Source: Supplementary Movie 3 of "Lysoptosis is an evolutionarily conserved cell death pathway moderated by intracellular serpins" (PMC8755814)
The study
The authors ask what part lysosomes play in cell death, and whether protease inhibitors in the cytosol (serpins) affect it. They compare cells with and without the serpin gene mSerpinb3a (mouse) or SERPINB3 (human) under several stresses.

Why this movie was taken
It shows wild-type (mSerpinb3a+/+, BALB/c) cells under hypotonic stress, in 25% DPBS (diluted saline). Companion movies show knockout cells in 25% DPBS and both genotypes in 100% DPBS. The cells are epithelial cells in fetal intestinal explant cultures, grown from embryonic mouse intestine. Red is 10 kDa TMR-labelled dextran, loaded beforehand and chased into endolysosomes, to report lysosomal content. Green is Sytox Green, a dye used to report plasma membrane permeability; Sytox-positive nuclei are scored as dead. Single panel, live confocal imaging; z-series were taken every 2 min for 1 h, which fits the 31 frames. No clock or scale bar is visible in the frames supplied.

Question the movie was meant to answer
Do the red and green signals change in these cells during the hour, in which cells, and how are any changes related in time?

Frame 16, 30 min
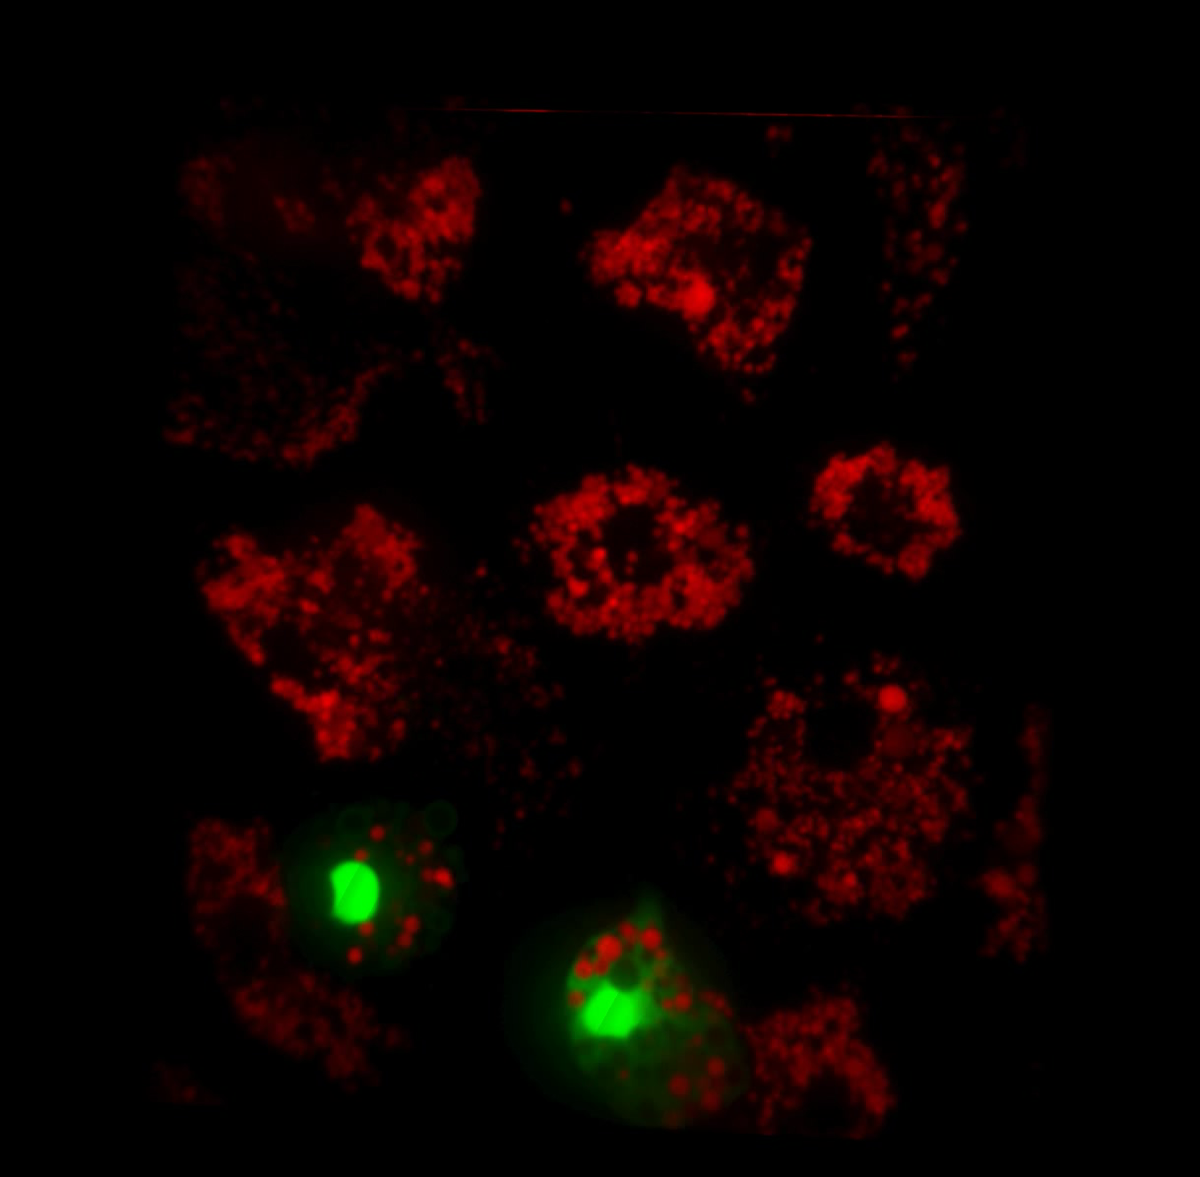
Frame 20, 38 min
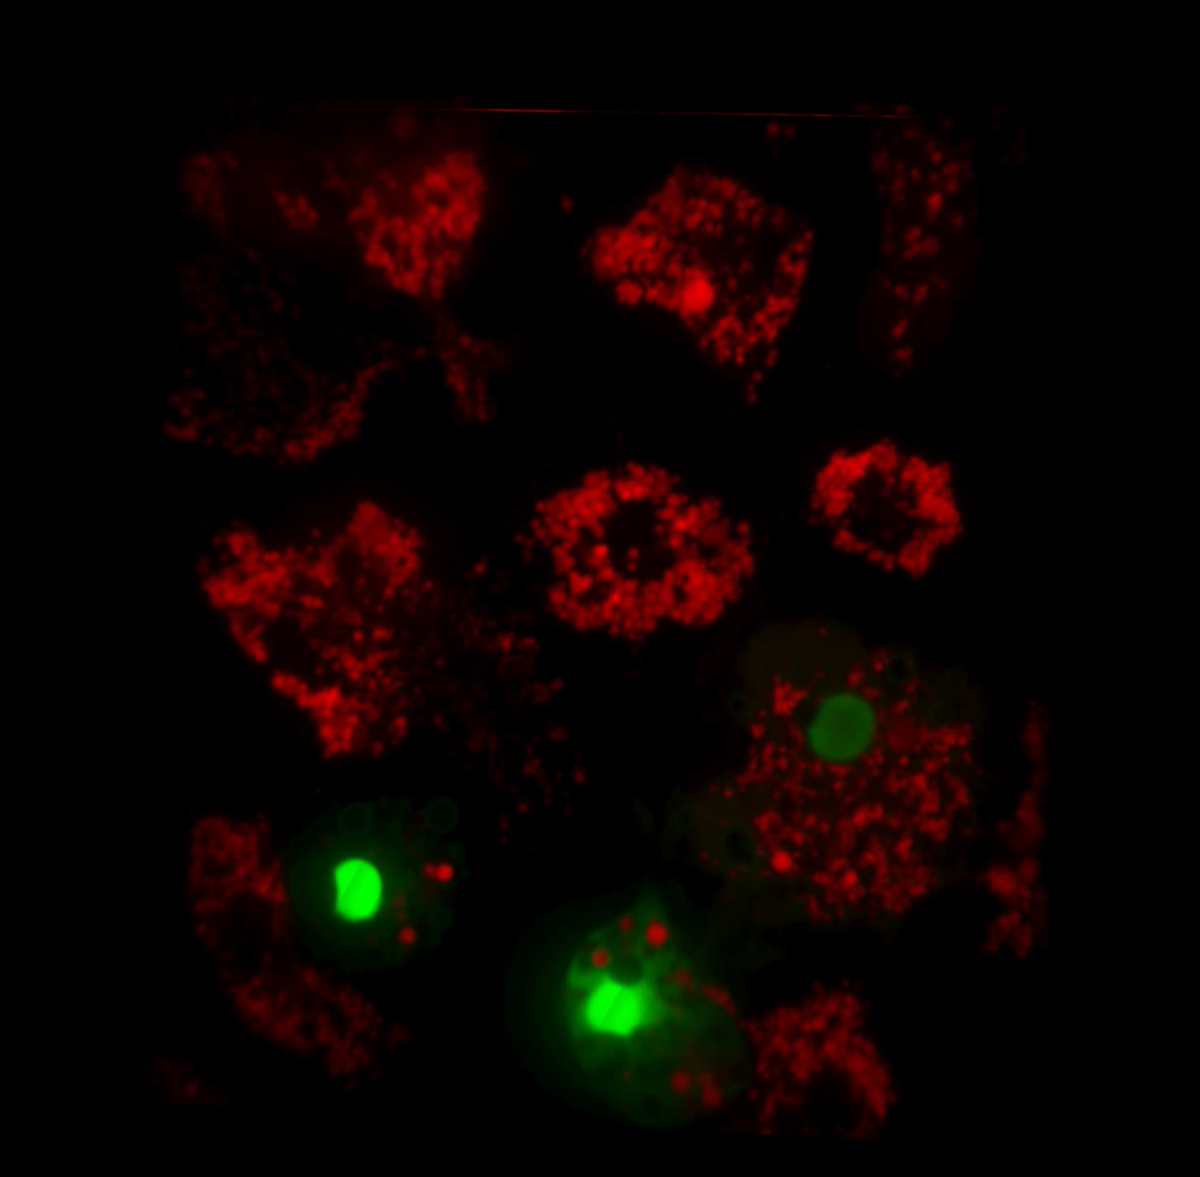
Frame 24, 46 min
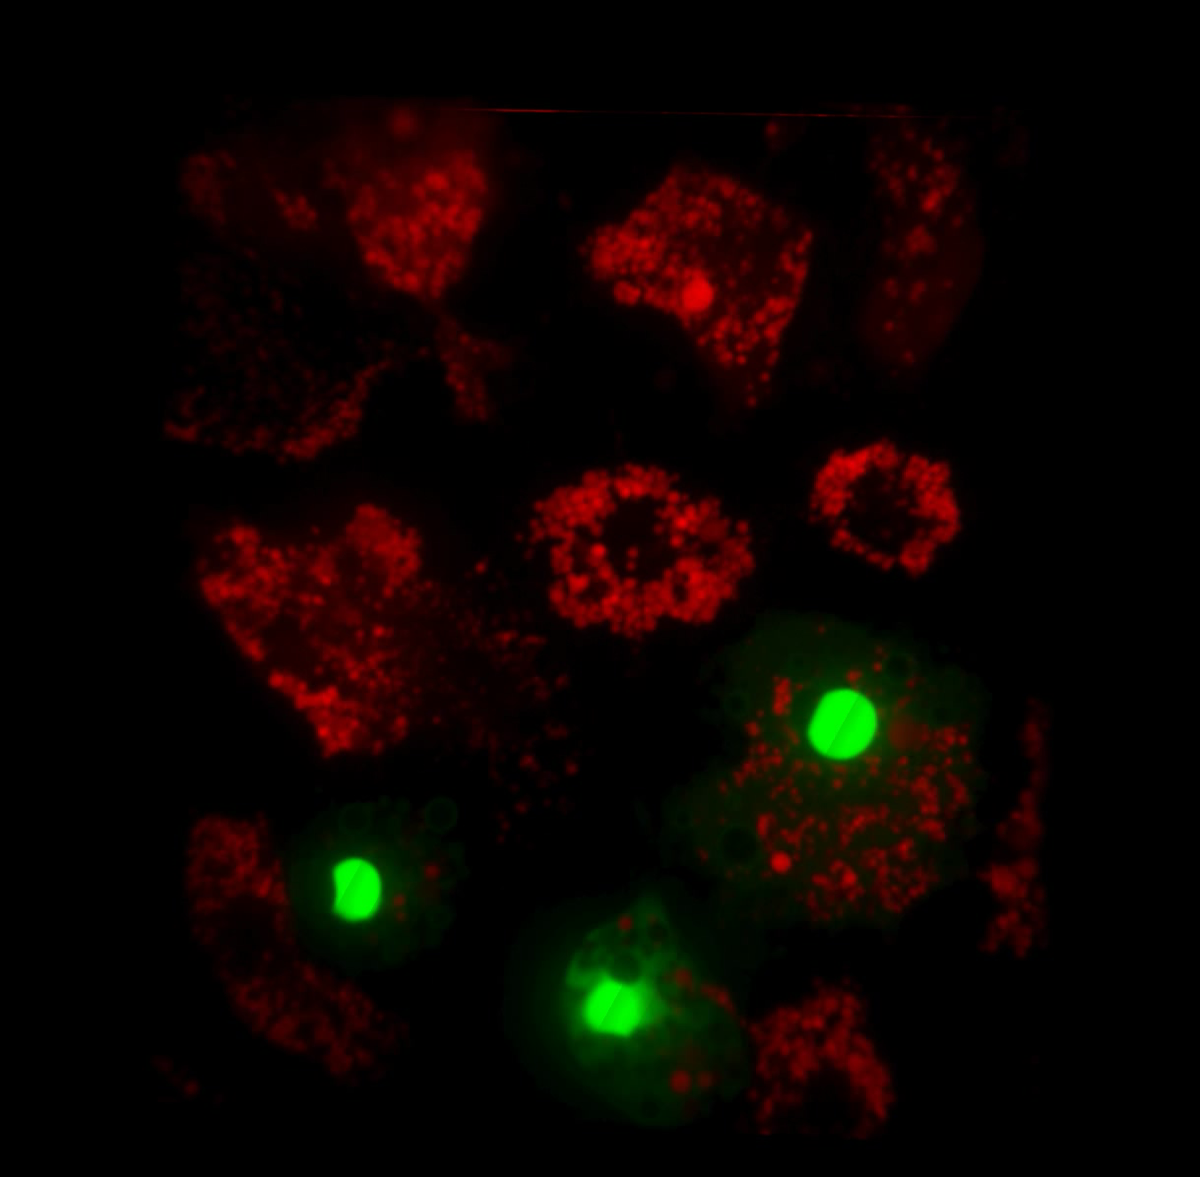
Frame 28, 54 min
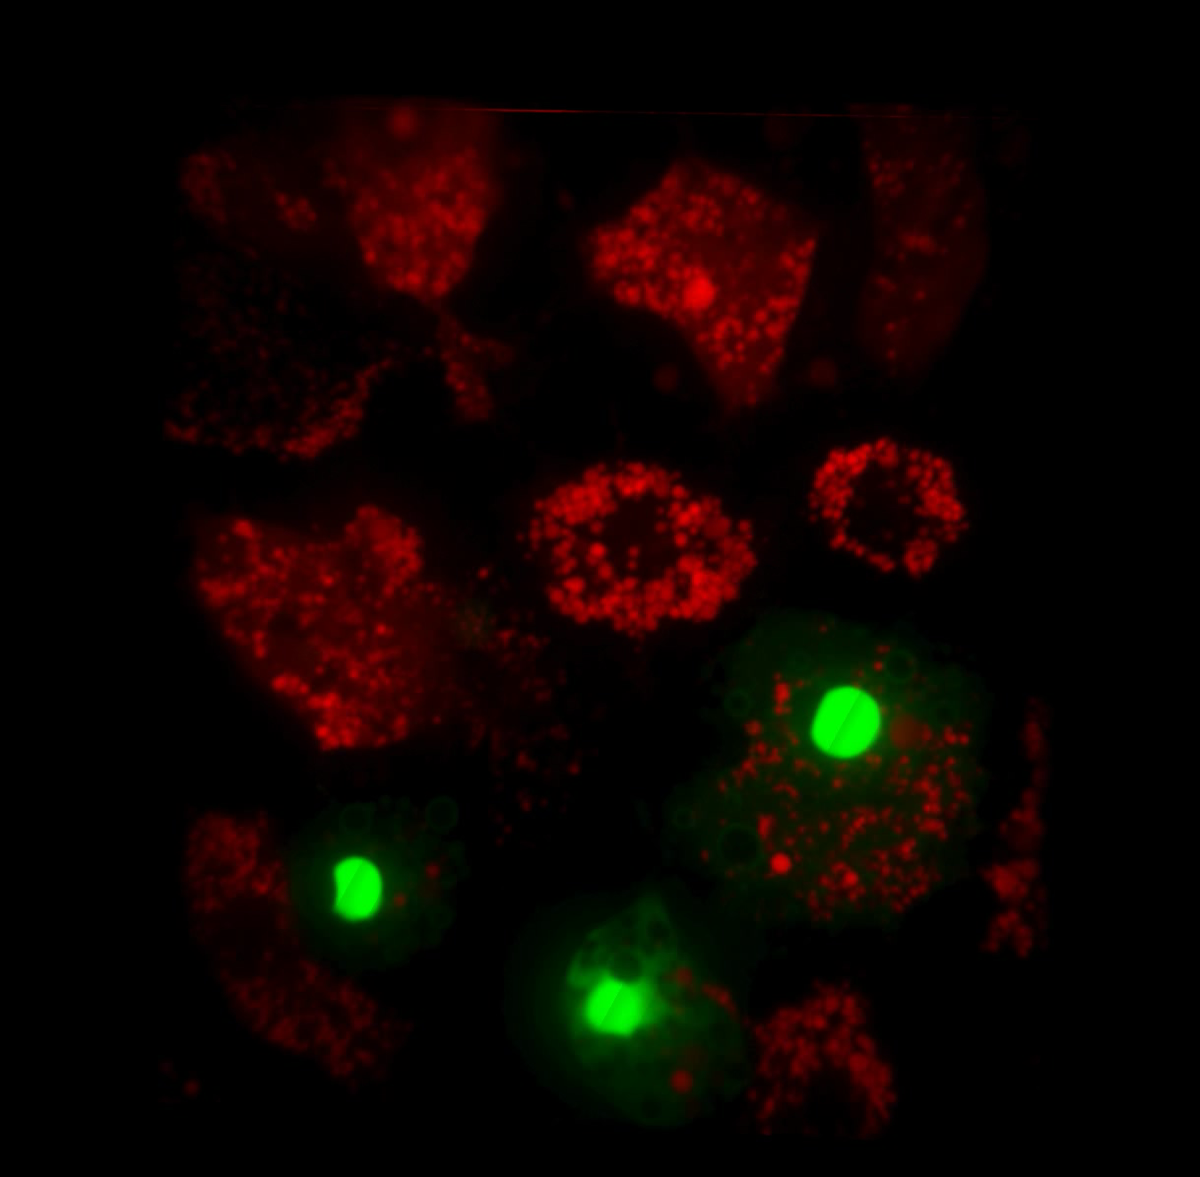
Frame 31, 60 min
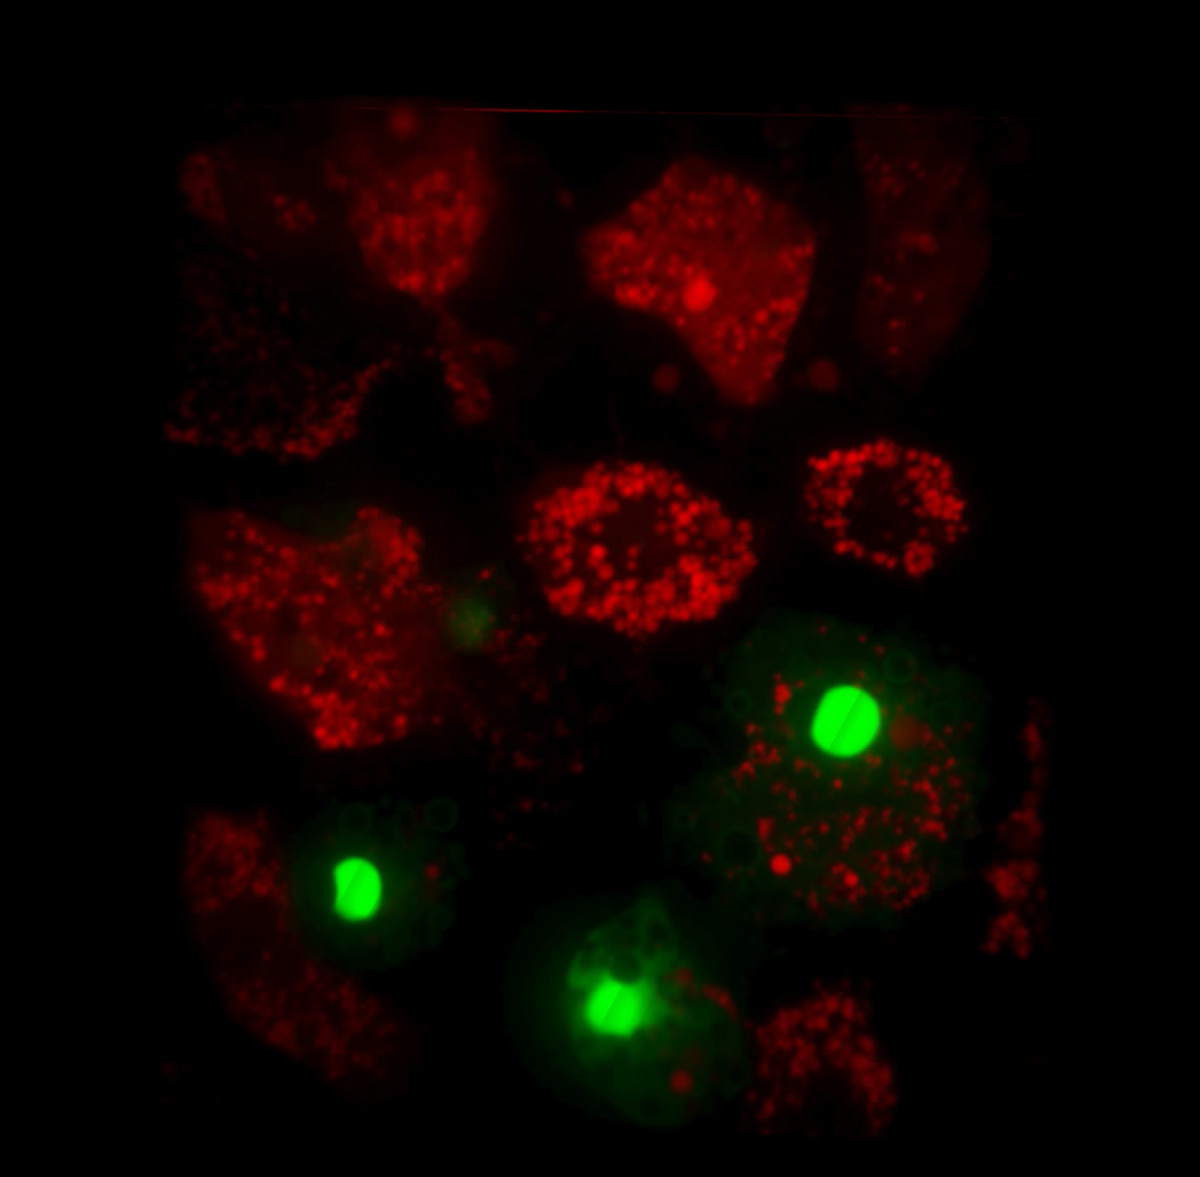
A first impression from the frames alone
Large lysosomes appear to lose dextran without collapsing, leaving round ghosts in the Sytox-stained cytoplasm. Seen: from about 32 to 40 min large dextran vesicles vanish, the biggest within one 2 min step (32 to 34 min). From about 40 min several round dark holes stand in the Sytox-stained cytoplasm of the same region and persist to 60 min. Inference: some holes may be former dextran vesicles whose membranes became leaky to 10 kDa dextran but did not disintegrate. That would mean permeabilisation by pores or a brief tear, not bursting, and a limiting membrane still present for ESCRT recruitment. Established: Sytox brightens on nucleic acid, so a lumen without RNA stays dark whether or not the dye can enter. The earlier notes treat vanished vesicles as ruptured and do not mention ghosts.

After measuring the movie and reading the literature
Some emptied lysosomes may leave faint dark discs
In one dying cell, 8 of 16 large vesicles that lost their red dextran left a faint dark disc in the green-stained cytoplasm, while the largest left none and the movie cannot show whether a membrane remains around any disc.

The decisive tests cannot be run here. They need raw z-stacks and separate channels, a membrane marker and a second dextran size. So whether a shell survives, and whether dextran left by a pore, a tear or a burst, is untested.

The first reader saw large red vesicles vanish in a dying cell and round dark holes stand in the green cytoplasm afterwards, and proposed that some holes are emptied lysosomes.

Vesicles do lose dextran, often within 2 min and asynchronously, while a neighbour keeps its red, which argues against bleaching or focus. The ghost claim holds only for some. Compared with cytoplasm matched for radius, brightness and distance from the nucleus, 8 of 16 emptied vesicles in the bottom cell remain darker than the 5th percentile. The largest vesicle, central to the reader's account, leaves no hole, nor do three others; four are borderline. In the other dying cells the counts are 1 of 15 and 4 of 14. The claim is therefore about part of one cell's vesicles. Three residual discs checked are stable, and five profiled have roughly the former vesicle's radius.

Two further points weaken the reading. Of 28 late holes, only 10 overlie vesicles that were fully emptied; five overlie vesicles still red, and nine overlie no earlier red blob, including the most obvious hole. And the holes date from about 26 min, when the vesicles are still red, and are deeper then, 0.51 against 0.83 after loss. That shallowing looks like dye entry, but the movie appears to be a volume render in which red may mask green. Hole depth follows red in one vesicle and nuclear red falls as green rises in one knockout nucleus, though other masking tests were mixed. Masking cannot make a hole where red is gone.

The sampled isotonic frames show no red loss or green cytoplasm. Knockout cells had dextran-free vacuoles beforehand, so their rings are uninformative.

The most likely account, about 0.55, is that some swollen lysosomes empty and leave a dark body while others disappear. That the body is the old lysosome is inferred.

The paper shows this field in Fig. 1 and related cells in Fig. 2, reports partial dextran loss and vacuolization, and does not link the two; supplement passages add nothing. Leaky lysosomes that keep membrane are known, as are dye-excluding LAMP-1 vacuoles after hypotonic stress. This is a modest new case of a known kind.

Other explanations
A. Collapse or rupture of all vesicles. For: 4 of 16 bottom-cell sites, including the largest, show no hole, and 14 of 15 left and 10 of 14 right sites are not below the null. Against: 8 of 16 stay dark. Likely for some vesicles; about 0.15 as the sole explanation.

B. Dextran-free vacuoles or other dark organelles overlapping by chance. For: nine of 28 late holes overlie no earlier red blob; dextran-negative vacuoles exist early in the knockout. Against: 8 of 16 where about 1 is expected. About 0.2.

C. Non-additive render. For: clipped, slanted fields, Volocity/LASX named in Methods, masking tests above. It can deepen holes at red vesicles; it does not explain holes where red has reached 0-2. About 0.7 as contributor, 0.05 as whole cause.

D. Dense residue or gel that stays dark without a membrane. Not excluded; about 0.2, and compatible with the best explanation as worded.

E. Focus or bleaching. Against: (677,1079) keeps R 79-89 throughout and losses are asynchronous. Under 0.05.

These probabilities are not exclusive.

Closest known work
Nearest opened: PMC11599563 (passages). Hypotonic medium produces watery, mostly LAMP-1-positive vacuoles that exclude dyes and in earlier work did not take up dextran. Same: hypotonic, dye-excluding, lysosome-related. Differs: slow, in live cells, not followed from loss of preloaded dextran.

PMC7224388 (opened, passages): LLOMe releases lysosomal proteases, apparently size-dependently, while galectin-3 marks LAMP2-positive damaged lysosomes. Same principle of leak with membrane remaining; different agent and evidence.

PMC10558291 (opened, passages): damaged lysosomes persist as galectin-3 puncta and are repaired or removed.

PMC8755814 (source, opened): dextran loss and vacuolization, not linked vesicle by vesicle.

PMC4979493, PMC4043491: abstracts in search only.

Left as new: within one Sytox-positive cell, individual dextran vesicles followed to either a residual dark disc or none. No paper showing this was found in the searches made.

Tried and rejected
- Unmatched null, 10 of 15: replaced by matched null, 8 of 16.
- Phase-correlation drift disagreed between regions; replaced by SSD registration on the live neighbour.
- Group medians in the left (1.02, n=13) and right (0.99, n=19) cells suggested no ghosts; the per-vesicle matched test gives 1 of 15 and 4 of 14, with different inclusion rules. Smaller vesicles make weak holes harder to detect.
- Masking tests: suggestive in one vesicle and one nucleus, mixed elsewhere.
- My earlier statement that (627,972) never held red was too strong: R was 113 at frame 10 in an unresolved cluster, though no discrete blob is detected there in frames 1-13.
- Knockout rings: origin not resolved.

